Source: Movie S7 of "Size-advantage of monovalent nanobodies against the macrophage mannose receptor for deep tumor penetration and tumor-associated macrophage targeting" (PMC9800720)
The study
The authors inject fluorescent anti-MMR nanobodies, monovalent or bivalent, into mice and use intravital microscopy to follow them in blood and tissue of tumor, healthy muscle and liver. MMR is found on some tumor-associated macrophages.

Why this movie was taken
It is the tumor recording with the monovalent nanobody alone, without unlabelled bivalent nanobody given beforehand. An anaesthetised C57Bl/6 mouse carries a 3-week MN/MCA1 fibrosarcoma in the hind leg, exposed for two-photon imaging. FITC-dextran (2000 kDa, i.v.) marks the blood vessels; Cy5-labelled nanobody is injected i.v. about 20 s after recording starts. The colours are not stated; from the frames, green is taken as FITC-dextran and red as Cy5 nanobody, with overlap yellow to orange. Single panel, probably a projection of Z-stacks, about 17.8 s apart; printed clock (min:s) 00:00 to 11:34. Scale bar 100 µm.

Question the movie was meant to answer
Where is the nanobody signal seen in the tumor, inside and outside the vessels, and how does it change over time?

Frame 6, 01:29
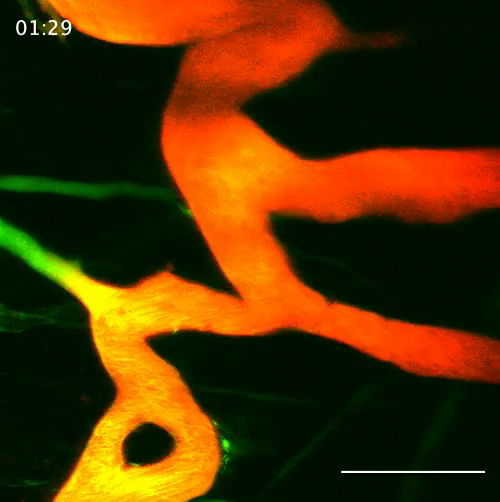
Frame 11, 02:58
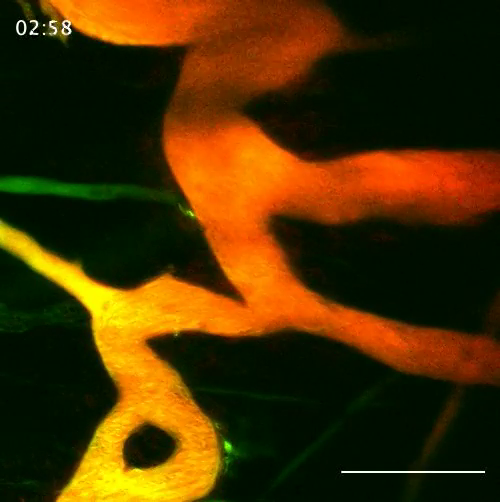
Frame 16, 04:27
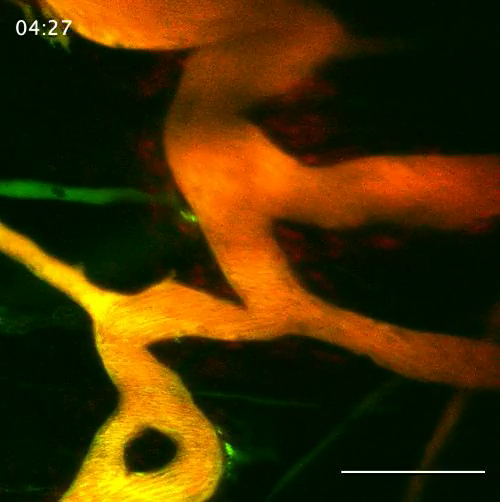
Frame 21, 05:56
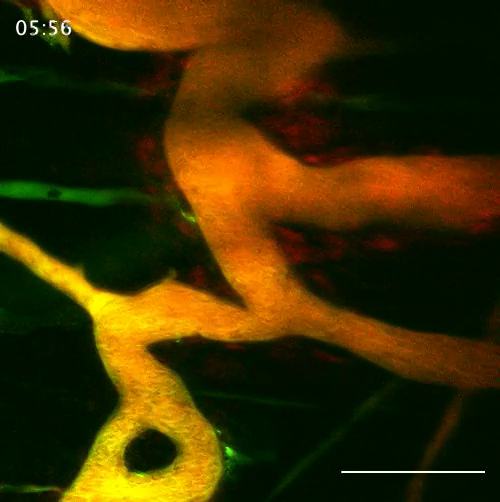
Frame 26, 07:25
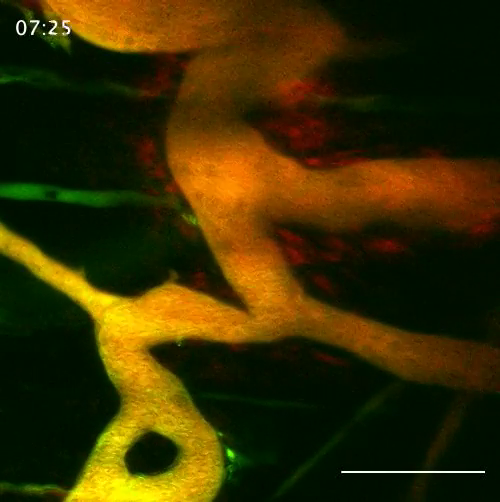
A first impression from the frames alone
A dextran-filled narrow vessel stays free of nanobody for ten minutes, although nanobody surrounds its trunk end. Seen: this vessel holds FITC-dextran from the start and never clearly gains Cy5, while the trunk it appears to meet fills within one scan. Later, Cy5-positive bodies collect in the tissue along the trunk wall where the narrow vessel ends, yet its lumen stays dextran-only. Established: a protein of about 15 kDa mixes with plasma and should enter any perfused lumen quickly. Inference: the vessel probably holds old plasma delivered before injection and has since lost open inflow, as in intermittent perfusion or vessel regression. An absorbing lymphatic fits less well, because nanobody lies in the tissue next to it. If so, a dextran-filled vessel is not necessarily one that can receive the drug.

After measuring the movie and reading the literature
Some dye-filled tumour vessels hardly receive the drug
In two of three mouse tumour movies, one narrow vessel already full of blood-pool dye takes up almost none of the nanobody injected later, and in one of them a drifting dark body slows to a stop, suggesting that its fluid is nearly still; similar poorly filled capillaries also occur in healthy muscle.

What could not be tested comes first: single z-planes, raw Cy5 and vessel stains are not available, so the cause is inferred.

Blood vessels carry green dextran from the start; red nanobody arrives at frame 6. The trunk fills within one scan and its side vessel by the next. A straight vessel about 10 µm wide that seems to end on the trunk does not. Its red stays at 6-14 display units for ten minutes, near the 6-11 expected from green bleed-through, while filled vessels of equal green read above 200. A dimmer vessel turned red by frame 8. The observation stands, softened from 'free' to about 1-3% of a filled vessel, and 7-9% near the trunk.

One thing was missed in the still frames. A dark, cell-sized body appears near the trunk at about frame 8, drifts away, slows with a time constant of about 58 s and stays parked from about frame 19. This is one event. It shows a real lumen and suggests nearly still fluid. No such body is seen in the sampled frames before the injection, so the lumen is nearly free of red cells.

The vessel probably does not open into the trunk there: little nanobody followed the body in, and diffusion should have brought more (assumed constants). In tumour movie S9 a branched green-only vessel overlaps a trunk, green adds up at the crossing, and lumen red never exceeds its flanks, although an equally dim vessel fills. So the count is one clear vessel in each of two of three tumour movies.

Three results go against a stronger claim. Muscle movie S6 reaches 3-4% unfilled area later on, and healthy muscle S5 has a green-dominated capillary that seems to touch filled ones; so this is not tumour-specific, and the diffusion argument is weaker. The S7 vessel's dextran falls late, unexplained. S9 shows no parked body.

I favour a blood vessel with stagnant plasma (60%) over a lymphatic (20%) or very slow feed (15%). The first reader's old plasma without open inflow is plausible; intermittent flow or regression is not shown.

Fig 4A prints these vessels, but no passage read discusses them, and Fig 4B averages nanobody over dextran-thresholded vessels. Fig 3 gives the same plots for muscle. Two-tracer mismatch in tumours is long known; this is a new live example, and a caution that a dextran-filled vessel is not always one a drug can enter.

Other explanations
1. Lymphatic holding leaked dextran, about 20%. For: red-cell-free, one slow body, no Cy5. Against: tissue green beside it stays at background (about 15 beside 115); green near that expected of blood plasma; straight 10 µm tube. Nearby nanobody does not exclude it, since most tissue red looks cell-bound.
2. Vessel fed by another, very slowly perfused branch the bolus had not reached by 11:34, about 15%. For: retained dextran, late fall of green. Against: the body is parked for 6 min.
3. Vessel open to the trunk but plugged at its mouth, about 3%. Against: the body leaves the mouth, and little nanobody follows.
4. Artefact (threshold, bleed-through, drift, fibre), about 2%. Against: matched and dimmer vessels redden; a body moves inside.
Sub-question: the body may be a crawling leukocyte (about 15%). 25-50 µm/min with exponential slowing suits drift better. If it crawled, both the fluid-displacement and the still-fluid readings from it are lost; missing Cy5 remains.

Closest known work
Nearest opened: PMC2033749, two blood dyes injected 20 min apart in melanoma xenografts, looking for vessels stained by only one; it cites earlier rodent-tumour work showing transient perfusion this way, and its own 1.5-3.0% mismatch was no greater than after simultaneous injection. Same: two-tracer logic. Differs: fixed sections, no drug, no live view.
PMC2033822 (opened, passages): live counts of tumour venules with stopped or reversed flow. Differs: no second tracer, drug-induced change.
PMC7019176 (opened, passages): nanobody-photosensitizers and 2000 kDa dextran show no-flow tumour areas after phototherapy. Differs: treatment-induced, dextran second.
PMC8426228 (opened, passages): first-pass tumour vessel imaging; no matching passage found.
PMC2247238 and PMC8395146: abstracts only.
Left as new: a live view of a nanobody nearly excluded from a dextran-filled tumour vessel, with one body parking in it. Searches were limited.

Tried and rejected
Bleed-through, dimness and drift rejected as explanations. Tumour specificity tested and not supported: S5 and S6 muscle contain similar segments. The unfilled-area scan includes fibres and pieces smaller than a vessel, so it is only a guide. Of three hand-placed S5 lines, two fail as tests: the lower-left one is contaminated by a neighbour at frame 6, and the 'filled' one missed its lumen. A check used a fixed row and missed the vessel; a check crashed and was redone as a check. Automatic tracking in a check locked on a fixed dip at x 167 before frame 9, so earlier body positions come from the kymograph and are approximate.

